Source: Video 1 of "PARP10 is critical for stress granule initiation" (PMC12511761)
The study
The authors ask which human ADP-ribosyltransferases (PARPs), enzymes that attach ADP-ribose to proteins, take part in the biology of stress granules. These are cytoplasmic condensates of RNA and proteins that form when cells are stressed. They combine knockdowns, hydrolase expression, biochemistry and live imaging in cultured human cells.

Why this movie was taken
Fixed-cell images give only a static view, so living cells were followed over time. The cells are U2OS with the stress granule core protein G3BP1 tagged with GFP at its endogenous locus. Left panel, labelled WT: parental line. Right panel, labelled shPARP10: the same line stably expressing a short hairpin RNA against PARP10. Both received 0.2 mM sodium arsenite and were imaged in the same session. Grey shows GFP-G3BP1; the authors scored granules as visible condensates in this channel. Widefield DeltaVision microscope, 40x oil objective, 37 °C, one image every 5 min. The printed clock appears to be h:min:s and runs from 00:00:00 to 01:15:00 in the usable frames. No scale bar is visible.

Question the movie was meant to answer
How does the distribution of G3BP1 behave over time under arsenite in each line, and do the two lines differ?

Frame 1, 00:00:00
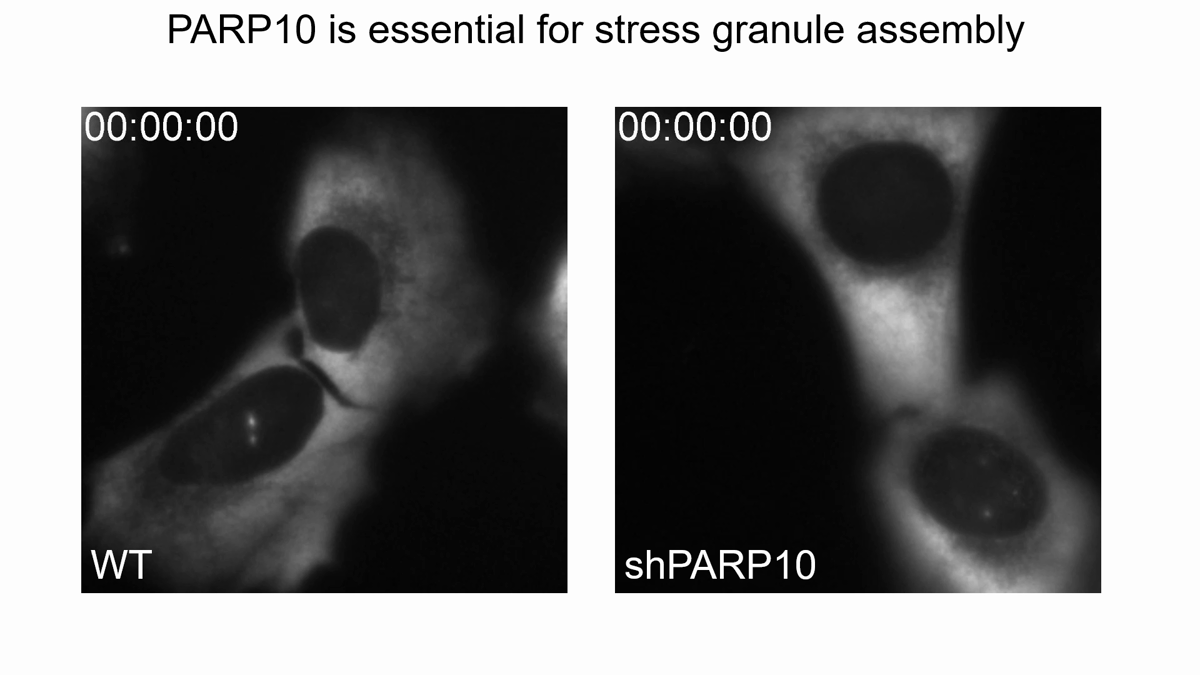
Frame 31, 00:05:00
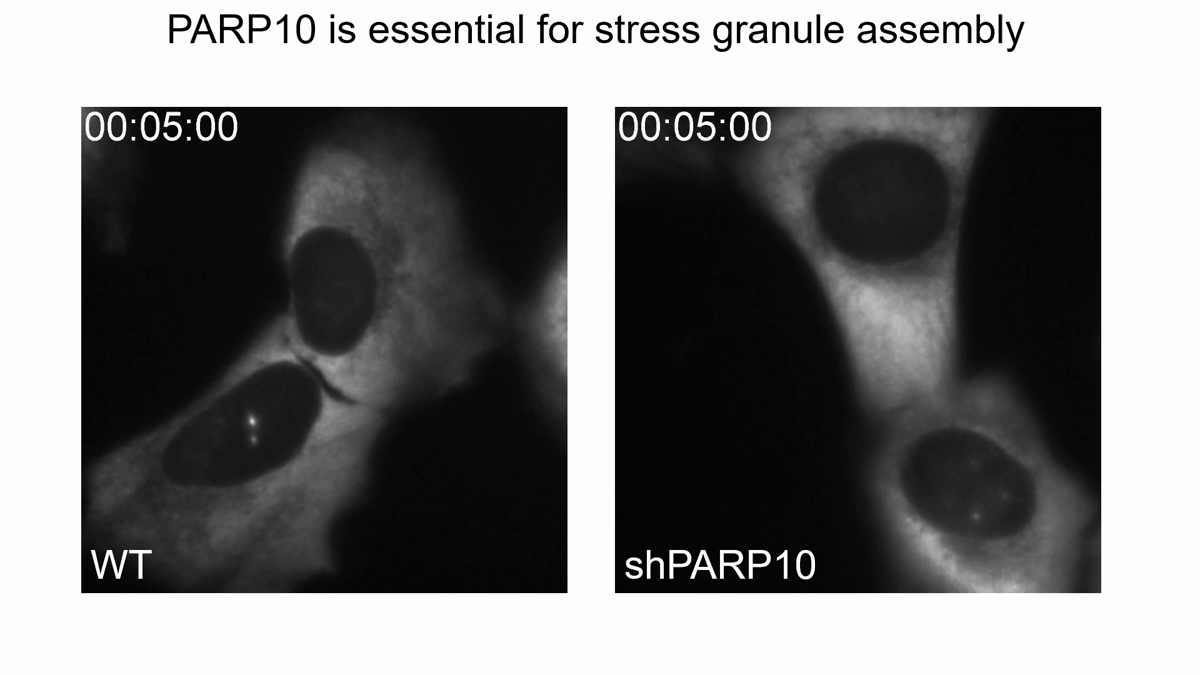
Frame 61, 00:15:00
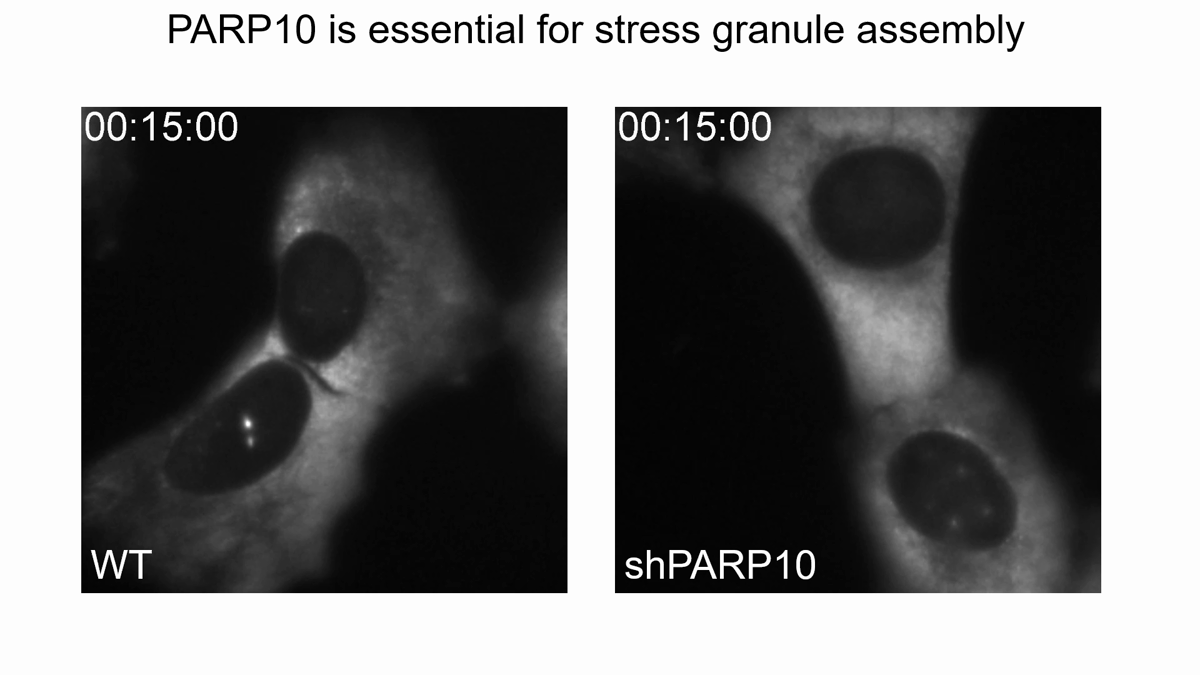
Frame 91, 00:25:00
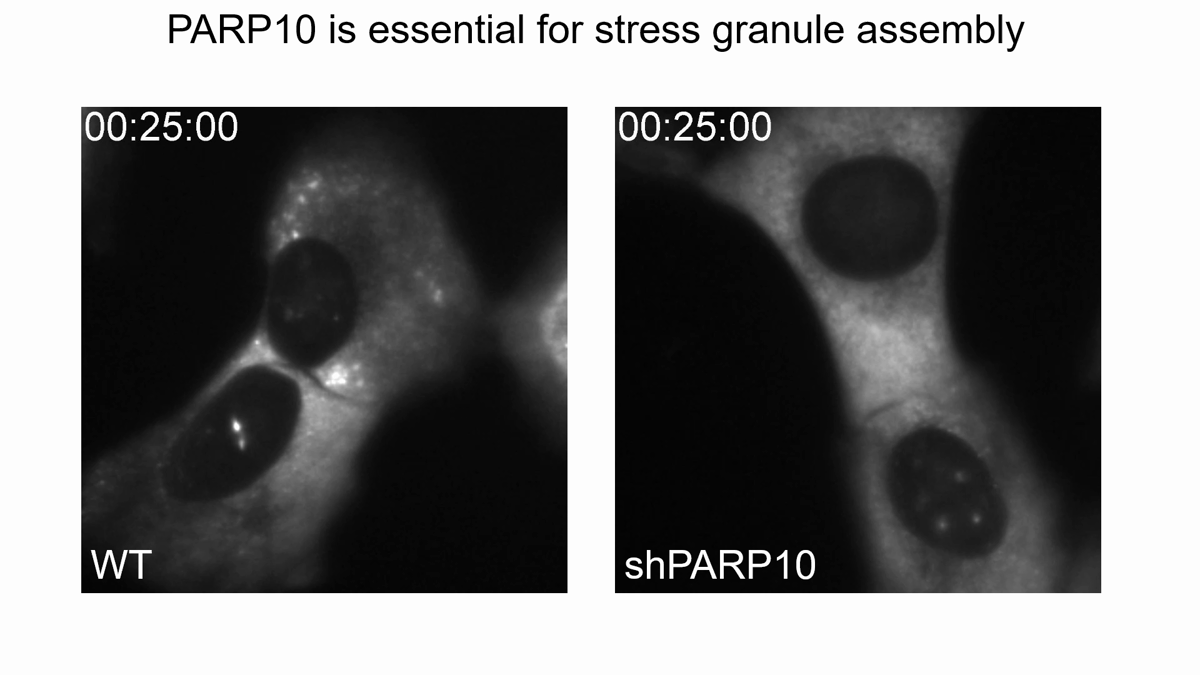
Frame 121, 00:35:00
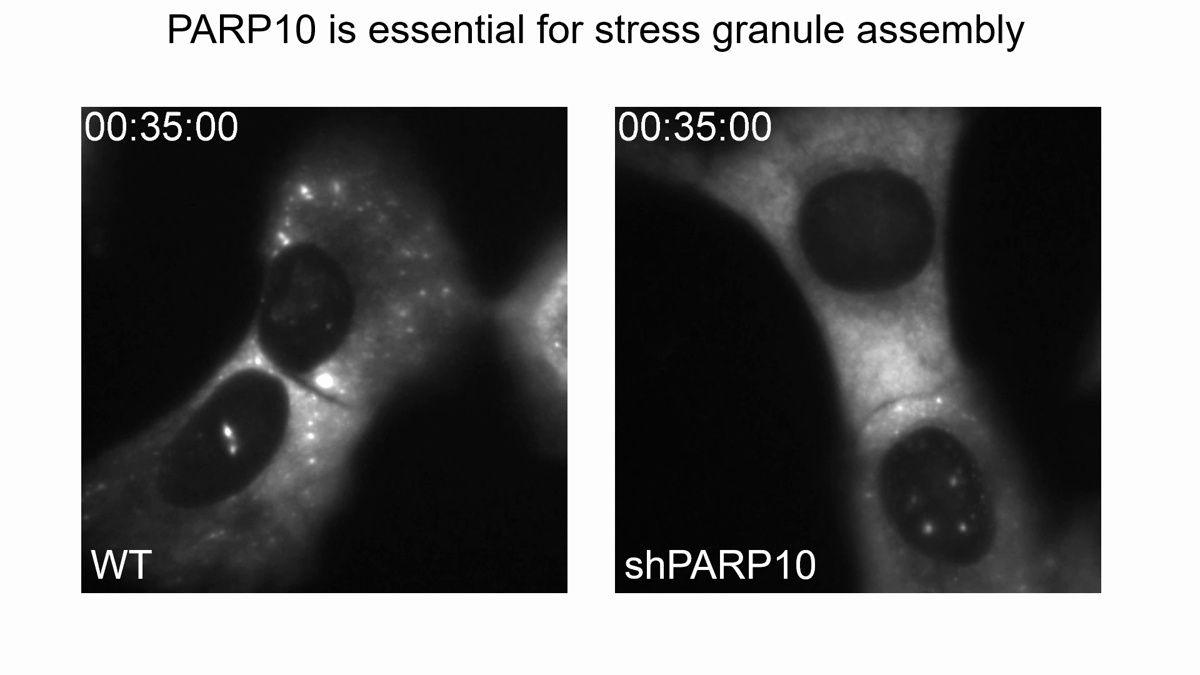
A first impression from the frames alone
Pre-existing nuclear G3BP1 foci strengthen under arsenite, beginning before clear cytoplasmic granules. Seen: a bright doublet in the lower WT nucleus and a few faint foci in the lower shPARP10 nucleus are present at 0 min. The WT doublet is already brighter by 5-10 min, when cytoplasmic G3BP1 is still dispersed. The shPARP10 foci brighten from about 20 min, just before or alongside that cell's first cytoplasmic clusters, and one becomes much the brightest. Established: G3BP1 is mainly cytoplasmic and arsenite granules are scored there. Inference: stress may load G3BP1 onto an existing nuclear body or RNA-rich site, or may change its import or export. Refocusing could contribute, but the brightest focus grows without narrowing.

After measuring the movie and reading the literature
Stress-granule protein gathers at nuclear spots
In all four human cells measured under arsenite, the stress-granule protein G3BP1 built up at spots within the outline of the nucleus, and in one of the four a spot pair present from the first image brightened about 10 minutes before clear granules in that cell's cytoplasm; whether the spots lie inside the nucleus is untested.

Whether these spots lie inside the nucleus cannot be tested here: there is one widefield plane, no envelope marker, no unstressed movie and no second movie. What can be said is narrower.

G3BP1 is a mainly cytoplasmic protein that forms granules under arsenite. In 4 of 4 nuclei measured, GFP-G3BP1 foci within the nuclear outline strengthen or appear over 75 min [21]. The first reader named two; the two upper nuclei, nearly clear at the start, gain them too [4,5].

In 1 of 4 cells the rise clearly comes first. The lower WT doublet, present at 0 min, gains 12-27% by 10 min and 29-47% by 15 min depending on aperture [26], while strong granules in that cell's cytoplasm increase only at 20-25 min [27,28]. The claimed change at 5 min is not secure: the peak rises and narrows slightly, but the wider aperture falls a little [26], as refocusing would give. A looser spot threshold blurs the cytoplasmic onset [27]. In the lower shPARP10 cell the foci dip at 10 min, then grow about ninefold, leading granules by 0-5 min [21,27]. In the upper cells there is no clear lead. Late growth is not focus alone: the doublet doubles while widening, and nucleoplasm in its cell stays flat [26]. Its peaks clip, so final values are lower bounds.

The foci belong mechanically to the nucleus. Three shPARP10 foci keep their spacing while turning 49 degrees, against 59 for the fitted nucleus [26], and patterns in three nuclei persist from image to image above a 180-degree null, weakest in the upper shPARP10 nucleus [39]. I did not test cytoplasmic granules the same way.

Intranuclear bodies and granules in envelope pockets or on the surface are about equally likely. The WT doublet at 0 min is brighter than nearly all its cytoplasm, so already a concentrate; the shPARP10 foci are not [21,27]. Irregular foci and rim dots [3], and dots in both G3BP1 and eIF3b in one siPARP10 nucleus of Fig S1D [37], favour pockets. Untagged control nuclei there show no comparable foci, so a tag effect is open. Import or export changes are unsupported.

Fig 2I prints these cells and Fig 2F shows puncta within nuclei [16,17], but the passages read report only percentage of cells with granules [10]. The nearest paper I opened, PMC6511838, has the same cell type, stress and marker without such foci in the passages read [38]. What remains new is a lead, not a mechanism: foci that move with the nucleus and load G3BP1 during arsenite. Confocal stacks with lamin, eIF3b and anti-G3BP1 in untagged cells, with and without arsenite, would decide it.

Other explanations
1. Stress granules in envelope pockets or attached to the nuclear surface (about 40%). For: pockets co-rotate; some shPARP10 foci are irregular, with fine dots along the rim [3]; one siPARP10 nucleus in Fig S1D has dots in both G3BP1 and the translation factor eIF3b [37] (crosstalk or overlap not excluded); foci in 3 of 4 nuclei arise roughly with cytoplasmic granules [21,27]. Against: the WT doublet is condensed at 0 min and grows before clear granules in its cell.
2. Free granules above or below the nucleus (about 8% for the named foci; more for the fine puncta of the upper nuclei). Against: persistence and rotation with the nucleus [26,39]; but I did not run the same test on perinuclear cytoplasmic granules, so how well it discriminates is unknown.
3. Refocusing (about 5% as sole cause). It may account for the 5-min change: peak height rises and width narrows 1 px while the r=28 sum falls slightly [26]. It does not explain later doubling with widening spots, or new foci in other nuclei.
4. Tag aggregate or other GFP artefact (about 7%): not excluded; Fig S1D counts in its favour [37].
5. Display rescaling: rejected as sole cause; nucleoplasm is stable while foci multiply [21].
6. Detection bias for the lead: a bright pair on a dark nucleus is easier to see growing than small clusters on bright cytoplasm. Not excluded.

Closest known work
Nearest paper opened: PMC6511838 [38]: U2OS cells, arsenite and tubercidin, nuclear speckles beside stress granules, G3BP1 as granule marker. Same: cell type, stress, marker. Differs: the passages read place G3BP1 in granules and report no G3BP1 foci within nuclear outlines. Left as new: arsenite-timed growth of GFP-G3BP1 foci that move with the nucleus.
PMC11635782 (opened [22]): nuclear G3BP1 mRNA, not protein foci.
Abstract only: PMC11998503 [9], a viral protein draws G3BP1/2 into the nucleus (infection, granules inhibited); PMC13554387 [31], nuclear LENG8 granules dissolve under stress and seed cytoplasmic granules (opposite direction); PMC9243388 [19], envelope invaginations, the basis of rival 1, no G3BP1; PMC6826007 [24], GFP-G3BP1 knock-in zebrafish granule reporter.
Nine searches of titles and abstracts found no matching report; a remark inside a full text would be missed.

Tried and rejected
Automatic nuclear outlines (7) leaked and were discarded; the first ellipse fit (8) missed the lower WT nucleus and was refitted (15). Scripts 11 and 32 returned nothing and were rerun in lighter form (21, 39). Summed cytoplasmic signal (21) was contaminated by cell edges; spot counts (27) have a background of 1-11 and depend on threshold. My earlier statement that the wide-aperture sum rose in every early step was wrong: with r=28 it falls at 5 min [26]. A WT versus shPARP10 difference was not pursued (two nuclei per line). Focus and rescaling rejected as sole causes of the late rise; bleaching would act the other way.

